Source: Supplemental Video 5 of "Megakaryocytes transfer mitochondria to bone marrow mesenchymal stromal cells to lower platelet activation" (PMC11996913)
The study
The authors study how megakaryocytes (MKs, the cells that make platelets) and bone marrow mesenchymal stromal cells (MSCs) interact, whether mitochondria pass between them, and whether this differs in sickle cell disease (SCD). They use mouse and human co-cultures and mice.

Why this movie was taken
It is one of a set of human co-cultures in which the MSCs differ (healthy donor, SCD patient, hemin-treated, or treated with a connexin 43 inhibitor). Here MKs derived from human cord blood were pre-labelled with the mitochondrial dye Mito Live Orange, then cultured with unlabelled MSCs from a patient with SCD. The single panel shows one fluorescence channel in magenta, presumably this dye; the MSCs were given no dye of their own. Live confocal imaging, 63x oil objective, with deconvolution; one image every 30 s, 251 frames, printed clock 00:00:00 to 02:05:00 (h:min:s). The time between starting the co-culture and the first frame is not stated. Scale bar 10 µm.

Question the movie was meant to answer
Where is the MK mitochondrial label in a co-culture with SCD MSCs, and does its distribution change over about two hours?

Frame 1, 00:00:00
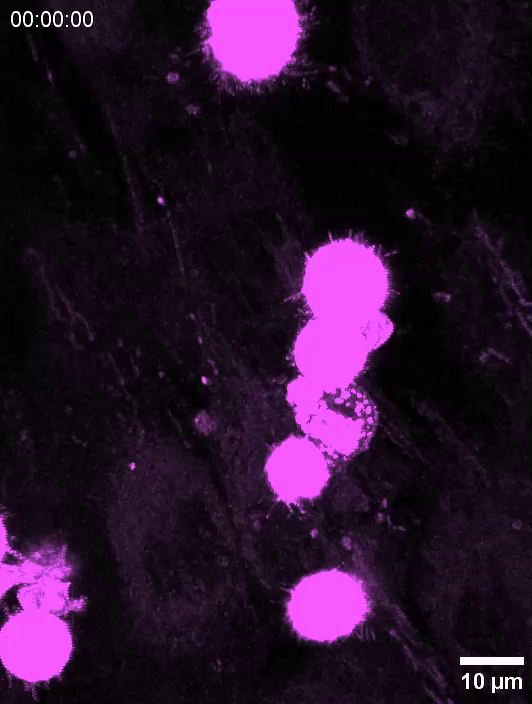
Megakaryocytes, the marrow cells that make platelets, mature in contact with mesenchymal stromal cells (MSCs), which form a flat supportive layer. In other systems stromal cells exchange mitochondria with their neighbours through tunnelling nanotubes, connexin 43-dependent contacts or shed vesicles. Because only the megakaryocytes were labelled, this experiment can reveal mitochondrial label passing from them to SCD MSCs, but not the reverse.

At the start the label sits overwhelmingly in the megakaryocytes. They are rounded and about 10–15 µm across, small as is usual for cord-blood-derived cells, and several are clustered in a chain. Most are saturated, so their mitochondria cannot be resolved. Short, fine projections fringe many of them, probably filopodia or retraction fibres. One cell in the chain instead holds separate round labelled bodies around a dim region, perhaps swollen, fragmented mitochondria in a stressed cell; a ragged, labelled mass near another megakaryocyte may be a damaged cell.

The surrounding MSCs are probably the source of the dim haze and long, roughly parallel streaks. This weak signal, and the few brighter puncta away from the megakaryocytes, could be label transferred before filming, leaked dye, autofluorescence or debris. No labelled bridge clearly joins a megakaryocyte to an MSC, so this frame alone does not establish transfer.

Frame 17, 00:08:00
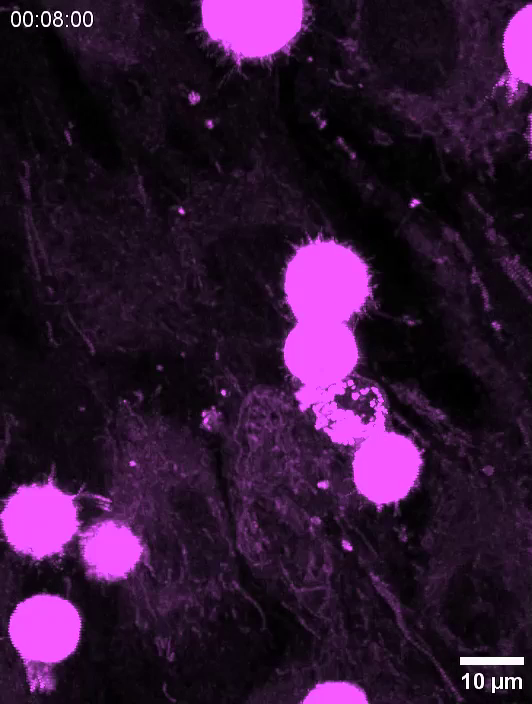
The MSCs are gaining label while the megakaryocytes stay saturated. From about 4 minutes, the faint haze resolves into fine, threadlike networks around dark ovals that are probably MSC nuclei, clearest in the stromal cell beside the chain. This arrangement fits the MSCs' own mitochondria. The rise is gradual and spans several MSCs, including ones not visibly touching a megakaryocyte, and I see no labelled body crossing. That fits free dye leaking from megakaryocytes and being taken up by MSC mitochondria better than delivery of whole organelles, though earlier transfer, unseen contacts or a focus shift could contribute.

The megakaryocytes differ in how firmly they hold this layer. The free cell below the chain sweeps about 19 µm in the first minute and leaves the field, too fast for crawling, so it was probably loosely attached and drifting. The lowest cell of the chain instead shifts by about a cell diameter around its neighbour, whose separate labelled bodies persist. Ragged lobes extend and retract on several cells within minutes, so the mass I called possible damage was more likely motile protrusions of cells coming and going at the field's edge. Saturation hides any dye loss from the megakaryocytes.

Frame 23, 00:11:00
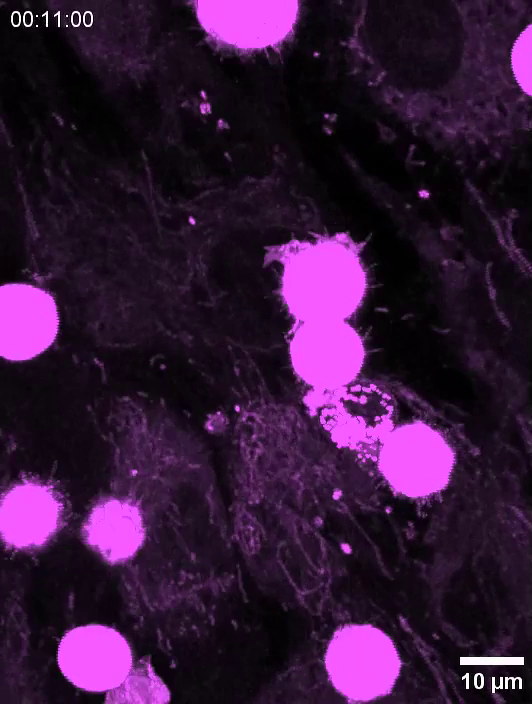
Some labelled cells are crawling by pushing out thin, broad sheets, probably actin-driven lamellipodia. The lower-left cell grows a fan at about 9:30 and follows it, moving about 9 µm in three minutes. The top cell of the chain also throws out a fan at 9:30, which sweeps around its edge and has largely folded back by 11:00, yet that cell stays put, so here it looks more like probing. Speeds near 3 µm/min are high for mature megakaryocytes, so these are probably immature ones or other cord-blood-derived cells.

The fans are strongly labelled. Lamellipodia usually contain few mitochondria, so some dye probably sits in cytoplasm or membrane, and label alone cannot be read as mitochondria. No piece visibly breaks off into an MSC.

The MSC threads are slightly clearer, including around the upper-right nucleus, but overall MSC signal barely rises. The cell with separate labelled bodies stays in place while its lower neighbour shifts a few micrometres, still touching it.

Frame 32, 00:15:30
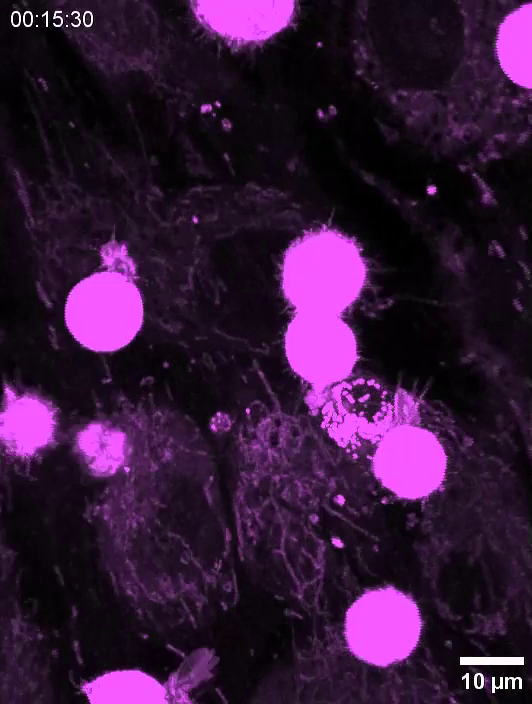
Labelled cells keep sampling the MSC layer, and their movement stays mixed. The left-edge cell extends a fan, apparently a lamellipodium, from about 12:00 and crosses roughly 13 µm, yet by 15:30 its body has slid past the fan, now crumpled behind it. The top and bottom chain cells again extend and withdraw fans without leaving their neighbours, fitting active probing held by adhesion.

The left-hand pair behaves differently: after shifting irregularly, both jump the same way between 15:00 and 15:30, one by about 10 µm. That is too fast for ordinary crawling, so they are probably loosely attached and drifting; displacement alone should not be read as motility.

The smaller one comes to rest beside a bright punctum over an MSC, but that punctum was there before contact, so it is not evidence of transfer. MSC threads look somewhat crisper around the nuclei while others fade, which a slight focus change could explain as well as continued dye uptake.

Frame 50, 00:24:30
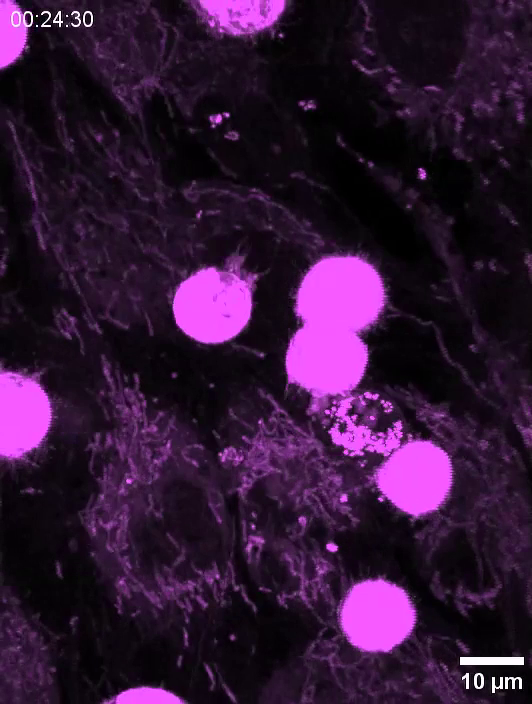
The MSCs now carry label throughout their own mitochondrial networks. Threads have become brighter and crisper around several nuclei and in long stromal processes, without a comparable burst at any megakaryocyte contact. Because this builds gradually across several MSCs, dye uptake into resident mitochondria remains the simplest explanation, although better focus may contribute and small organelle transfers cannot be excluded. One curved thread runs close to the top chain cell, but I cannot tell whether it joins that cell or is an MSC mitochondrion passing beside it.

The left-hand cell moves about 17 µm toward the chain in bursts, with roughly 9 µm covered by 17:00, then a pause. A fan on its chain-facing side precedes or accompanies the advances, fitting active crawling. The top chain cell pushes out a large fan by 21:30 and withdraws it by 23:00.

The smaller left-hand cell almost vanishes at 17:30 and is back at the MSC edge 30 s later. It is still bright at 23:30, shrinks at 24:00 and is gone by 24:30, as a loosely held cell lifting out of the imaged depth would. It leaves no obvious bright deposit, so contact alone did not produce visible bulk transfer.

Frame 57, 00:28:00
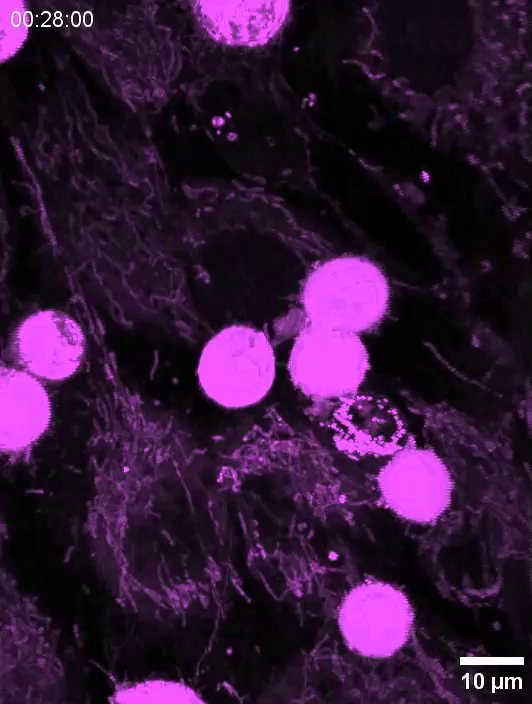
The left-hand cell keeps exploring, but now changes direction: it withdraws its chain-facing fan by about 26:00 while its body slides away from the fan, off an MSC nucleus. It then swings toward the chain, nearly touching the middle cell at 27:30, and backs off slightly by 28:00. A dim lobe now lies between them, probably a probing protrusion, though its owner is unclear. The vacated MSC surface shows no bright deposit. The top chain cell's thin projection also lasts only about a minute.

A labelled cell appears beside the left-edge cell at 25:30, ragged at first and rounded by 26:00. It lands about 8 µm from where the smaller left-hand cell lifted out of view a minute earlier, so it may be that cell settling again rather than a new arrival. MSC mitochondria next to it look more continuous along their process, perhaps through rearrangement or focus.

The curved thread near the top chain cell no longer reaches toward it, making a stable bridge less likely. MSC label hardly rises. Some megakaryocytes show faint internal texture, so saturation may be easing through dye loss, bleaching or focus.

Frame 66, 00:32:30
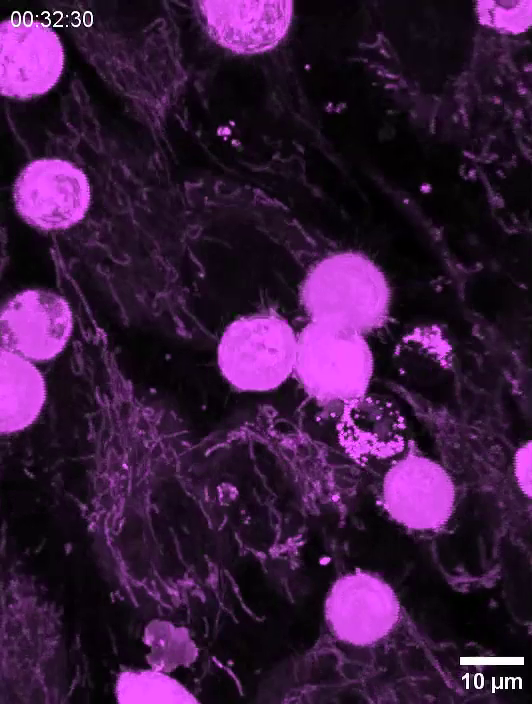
The left-hand cell now docks with the chain: it closes the gap, meets the middle cell by about 31:00 and stays in contact. The dim lobe moves with its upper edge and shrinks to short projections by 32:30, so this cell probably owned it. The bottom-edge cell turns a small ragged crown at 29:30 into a lobe about 8 µm across, still apparently joined to it. This is probably another protrusion, although shedding could begin this way.

Several labelled cells arrive. One appears at upper left by 29:00, travels about 5 µm in a minute, then settles over an MSC process. The threads beneath it could be mistaken for tethers, but a long MSC thread lay there beforehand, favouring resident mitochondria. A second cell with separate labelled bodies appears beside the chain at 32:00, probably settling into focus, so that state is not unique to one cell.

MSC threads sharpen modestly in places, with no visible delivery at the new contacts.

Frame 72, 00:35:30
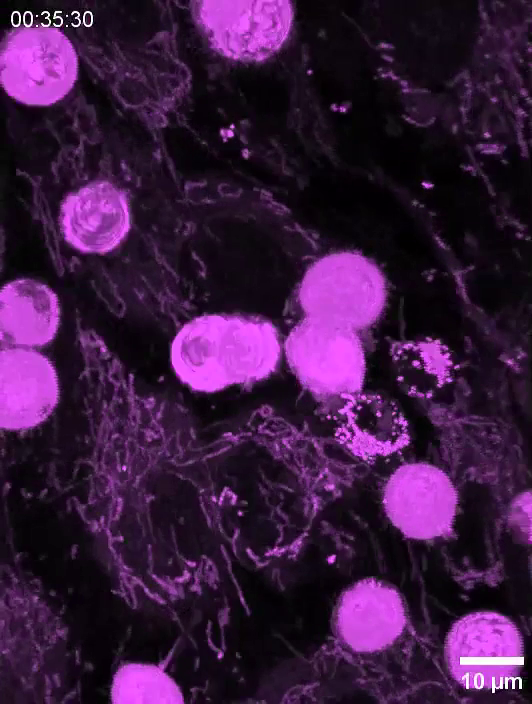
The contact between the left-hand cell and the chain proves temporary. They still touch at 34:30, a narrow gap opens by 35:00, and at 35:30 there are two overlapping, nearly full-sized bodies, about 17 µm across together. The body nearer the chain sits where the cell was 30 s earlier, so most likely one cell slid while the image was being acquired and was recorded in two places. A second cell settling beside it is possible. Division is unlikely, because the doublet forms within 30 s without visible furrowing and its lobes are barely smaller than the original cell. No bright deposit remains in the gap.

The bottom-edge cell draws its lobe back to a thin spike, so this was a protrusion rather than shedding.

The upper-left cell moves roughly 8 µm while MSC threads remain where it sat, further evidence against tethers. The long threads below it shorten abruptly by 33:30, probably because the MSC's process or its mitochondria pulled back, though focus could contribute. Mitochondrial threads around the lower MSC nucleus become somewhat clearer, again without visible organelle delivery.

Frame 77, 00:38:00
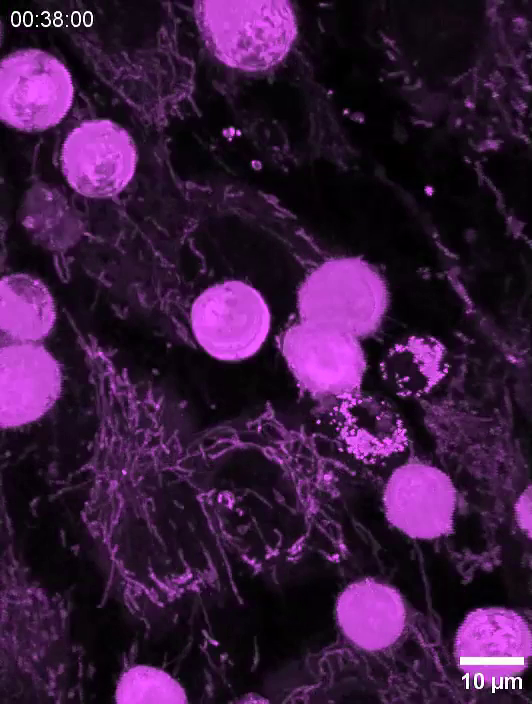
The left-hand cell is probably only loosely held to the MSC layer. It is a single body again by 36:00, so the doublet at 35:30 is best explained by the cell sliding during image acquisition rather than by a second cell settling. It then slips back toward the chain, nearly touches it at 37:00, and moves about 6 µm along the MSC edge in the next 30 s, looking elongated on the way. Short projections appear on its leading side at 37:00, but this is faster than normal crawling, so drift probably contributes.

The upper-left cell moves about 9 µm in uneven steps. The looped MSC threads beside its path keep their form, as expected for resident mitochondria. By 38:00 a dim, cell-sized body with a few puncta overlies them; its sudden appearance suggests a weakly labelled cell settling, though a cell remnant is possible. It is too large and sudden to read as organelle transfer.

Elsewhere, MSC label changes little, and both cells with separate labelled bodies persist.

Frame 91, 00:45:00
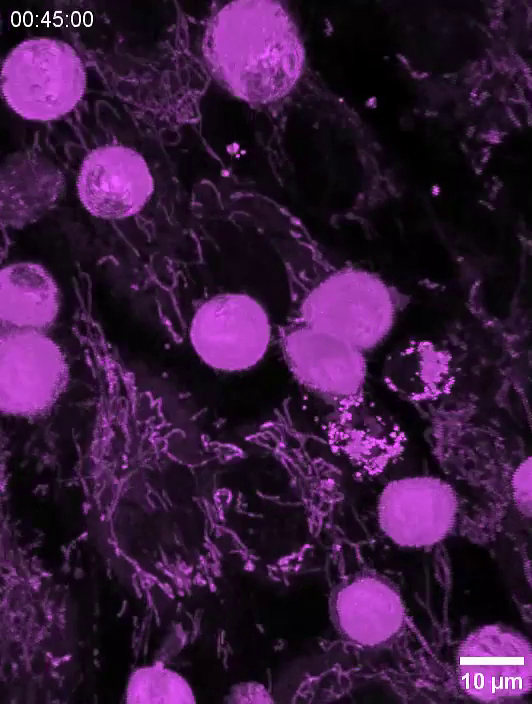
The MSCs are remodelling their own mitochondria: around the two lower nuclei, fine threads give way to fewer, thicker-looking strands and loops, and the arch over one nucleus opens a gap. Reshaping at fixed perinuclear positions fits fission, fusion and transport of resident mitochondria, although focus probably adds crispness. There is still no visible delivery from a megakaryocyte.

The two upper-left cells shift about 8–10 µm together, then largely swing back between 42:30 and 44:00 while nearby MSC threads hold position. Their shared reversal suggests drift of loosely held cells more than independent crawling. The dim body stays intact and slides several micrometres over the MSC, favouring a weakly labelled cell over a remnant.

One free punctum hops about 4 µm between 40:30 and 41:30, then stays near an MSC thread; it could be a vesicle or debris, and its origin is unseen.

In the lower cell with separate labelled bodies, these spread across the formerly dim centre, perhaps because the cell rolled. The bottom-edge cell extends another faint protrusion.

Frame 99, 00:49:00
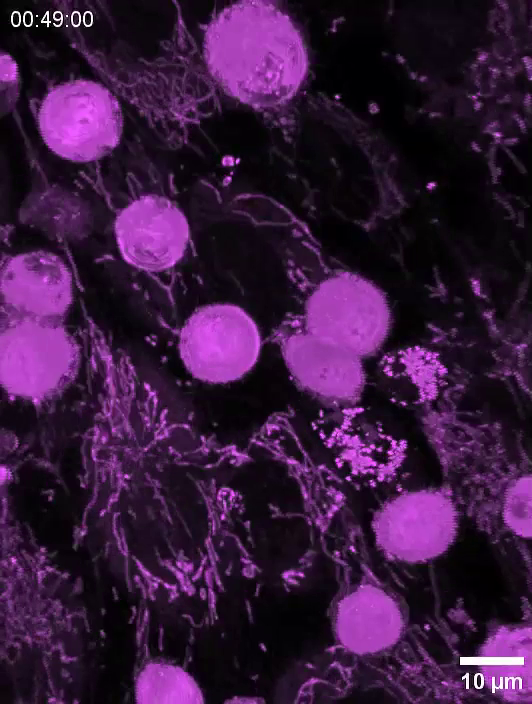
The SCD MSCs keep reshaping their own mitochondria. Beside the top chain cell, broken, beaded stretches become longer, more continuous threads, which fits resident mitochondria aligning or fusing, although focus could contribute. Strands next to the lower-left nucleus appear to radiate from one area, perhaps along microtubules. Overall MSC label barely rises, with no visible delivery.

The two upper-left labelled cells move about 9–10 µm the same way, including a shared 4–5 µm step between 48:30 and 49:00, and the dim body shifts with them. This strengthens the case for drift of loosely held cells. One ends above a forked thread that resembles a tether, but that thread was already in the MSC.

The dim centre in the lower cell with separate labelled bodies reopens by 47:00, then partly fills again. Rocking or internal movement explains this better than a single roll. The bottom-edge cell has lost its faint protrusion by 46:30.

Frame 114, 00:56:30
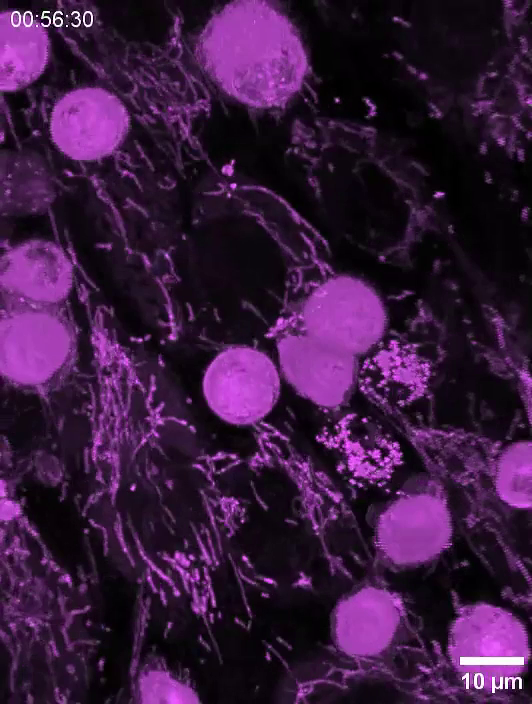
The megakaryocyte label is still being carried about by mobile cells rather than handed over at contacts. The two upper-left labelled cells sweep away together between 50:00 and 53:00, the lower by roughly 24 µm, so the cell now near the upper one's old place is probably the former lower cell. About 8 µm/min with a shared heading, then partial reversal, again fits drift. The dim body slides the same way. The forked thread under the lower cell stays behind, part of longer MSC threads that the departing cell uncovers, so it was not a tether.

The left-hand cell touches a labelled tuft beside the chain by 54:00, retreats, then moves about 7 µm past it by 56:30. The tuft and thin strand had looked like a possible bridge, but the tuft stays by the chain and no obvious deposit is left, so stable connection looks unlikely.

Around the lower-left MSC nucleus, branching threads become straighter, more parallel strands, probably realigning along the cytoskeleton or as the MSC changes shape; focus may contribute.

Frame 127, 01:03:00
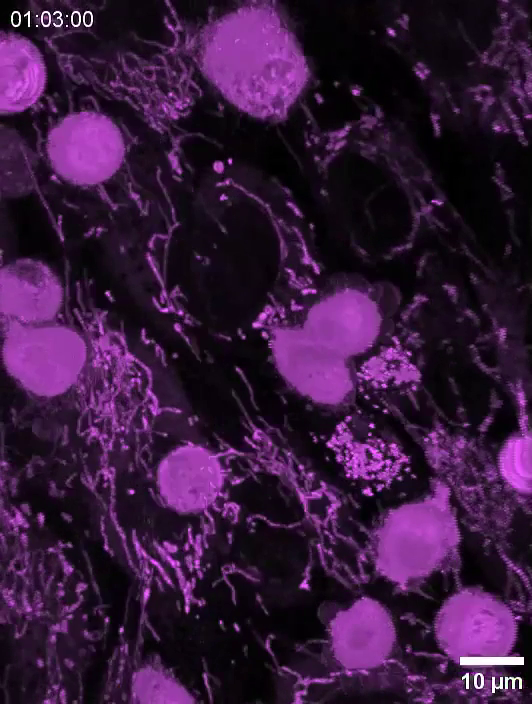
The left-hand labelled cell comes loose from its place near the chain and slides over the MSCs. It edges toward the far edge of the MSC process, swings back toward the chain by 1:01:00, then covers about 7 µm in the next minute and 15 µm in the one after, ending near the lower MSC nucleus. That speed fits drift rather than crawling. The threads fanning from its lower edge stay in the MSC when it leaves, so they were not holding it. At its new site, the threads meeting its side were also there beforehand, and no obvious deposit marks its path.

Several labelled cells push out dim, rounded lobes, notably the top chain cell at 1:03:00 and the bottom cell by 1:00:00. These look like blebs, pressure-driven membrane bulges that could reflect motility or stress. Another lower-right cell extends a brighter, ragged lobe from about 58:30, which persists.

MSC mitochondria outline the nuclei more clearly and form curved, looping networks beside the left-edge pair, consistent with continued remodelling, though focus may contribute.

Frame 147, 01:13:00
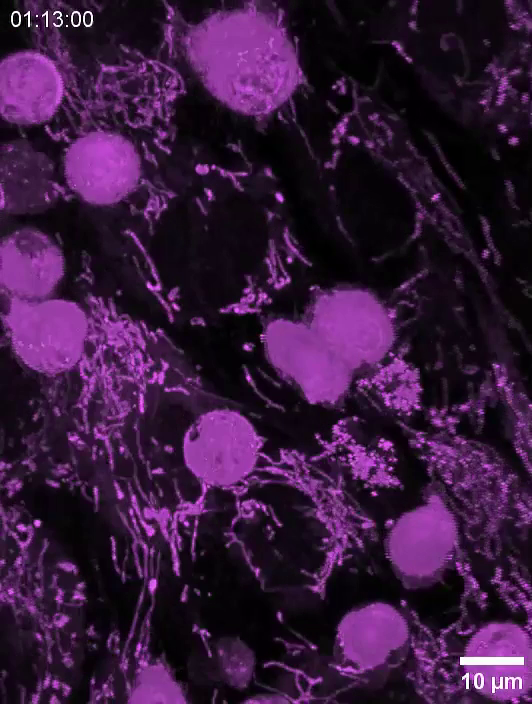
The left-hand labelled cell stops sliding and settles against the MSC. It has ruffled edges at 1:04:30, moves about 6 µm toward the chain by 1:06:30, then stays nearly in place as a smooth sphere just under 12 µm across. It measured about 10.4 µm while sliding but had been about 12 µm earlier, so it has regained its former size, probably by coming fully into the imaged depth or re-rounding rather than by swelling. A dark pocket at its edge by 1:09:30 enlarges, perhaps a vacuole excluding dye. MSC threads meet this cell, but they belong to the network curving around the lower nucleus, so contact is plausible and transfer is not shown.

The top chain cell bulges into an extra lobe by 1:06:30 and resorbs it by 1:09:30, resembling reversible, contractile blebbing.

Around the MSC nucleus above the chain, the long mitochondrial arch breaks into shorter pieces and clumps, while threads near the lower nucleus stay extended. That local difference suggests fission or retraction, although uneven focus could contribute. A dim body with puncta, visible by 1:11:30 near the bottom cell, is probably another weakly labelled cell settling.

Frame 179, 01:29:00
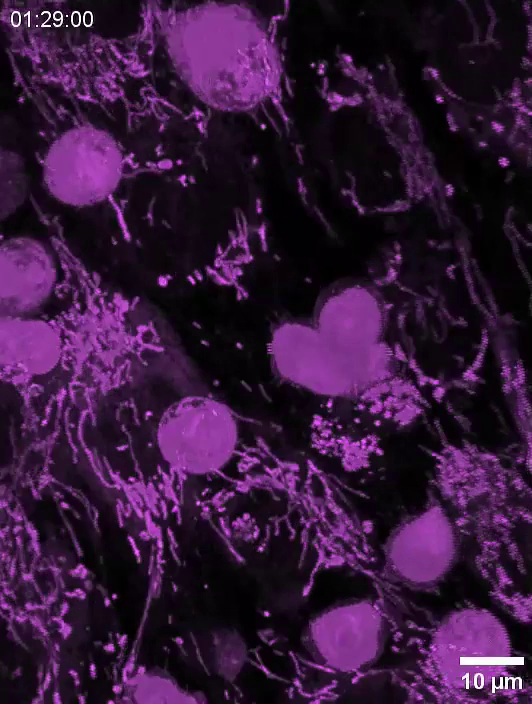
The SCD MSCs are moving their mitochondria with the stromal layer itself. Perinuclear threads on the left and centre shift about 3–5 µm together with the labelled cells on them, so much of those cells' displacement is probably passive, from MSC movement or contraction; stage drift fits less well because the teardrop-shaped cell at lower right hardly moves. Over the lower MSC nucleus, the thin mitochondrial outline breaks up and a cluster of rounded bodies forms by 1:15:30 and persists, while neighbouring threads stay long, suggesting local fragmentation.

The chain cells squeeze together by 1:21:00, then push out a dim-rimmed lobe about 10 µm wide that persists from 1:23:30, longer than their earlier blebs. The settled left-hand cell gains more dark peripheral pockets, supporting vacuolation.

Threads now reach the upper-left cell like tethers, but similar MSC threads bordered that nucleus beforehand. The lower-right cell touches its teardrop neighbour at 1:23:30 and withdraws, with no visible deposit; transfer remains unshown.

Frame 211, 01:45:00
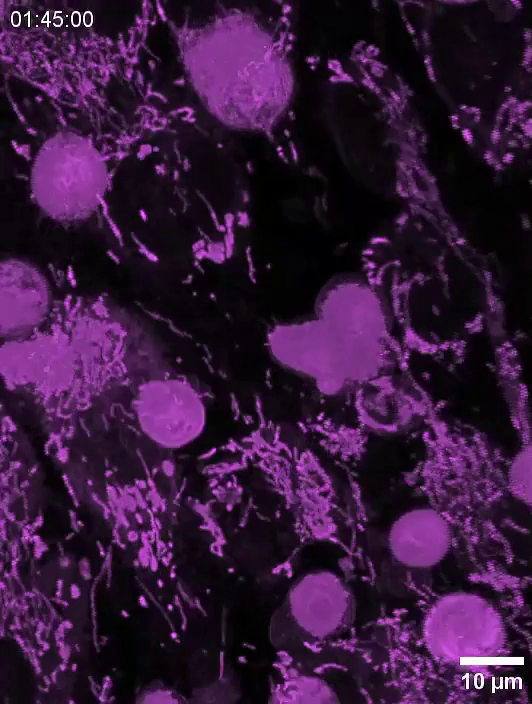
The SCD MSCs are shortening and curling their own mitochondria. Around the lower nucleus, the long threads of 1:29:00 draw into a compact network, and isolated pieces form hooks and small rings from 1:37:00. The parallel bundle to its left also gives way to short rods and rounded bodies by 1:45:00. This suggests fission with lost tension or swelling, possibly from stress or imaging light, and fits resident mitochondria rather than arriving ones.

Beside the chain, one granular cluster becomes a ring about 10 µm across around a dim interior by 1:42:30, perhaps because a large vacuole displaces its mitochondria.

The settled left-hand cell loses its dark pockets by about 1:35:00 and shrinks from nearly 12 to about 10.5 µm. If the pockets were vacuoles, they were reversible; a change in its focal position could also explain both changes. It bulges briefly on one side at 1:43:00–1:43:30. The teardrop cell rounds up, and the bottom cell contracts beside a dim, bleb-like lobe.

At the left edge, a labelled cell's outline blurs into MSC threads. That network predates the overlap, so this does not show transfer.

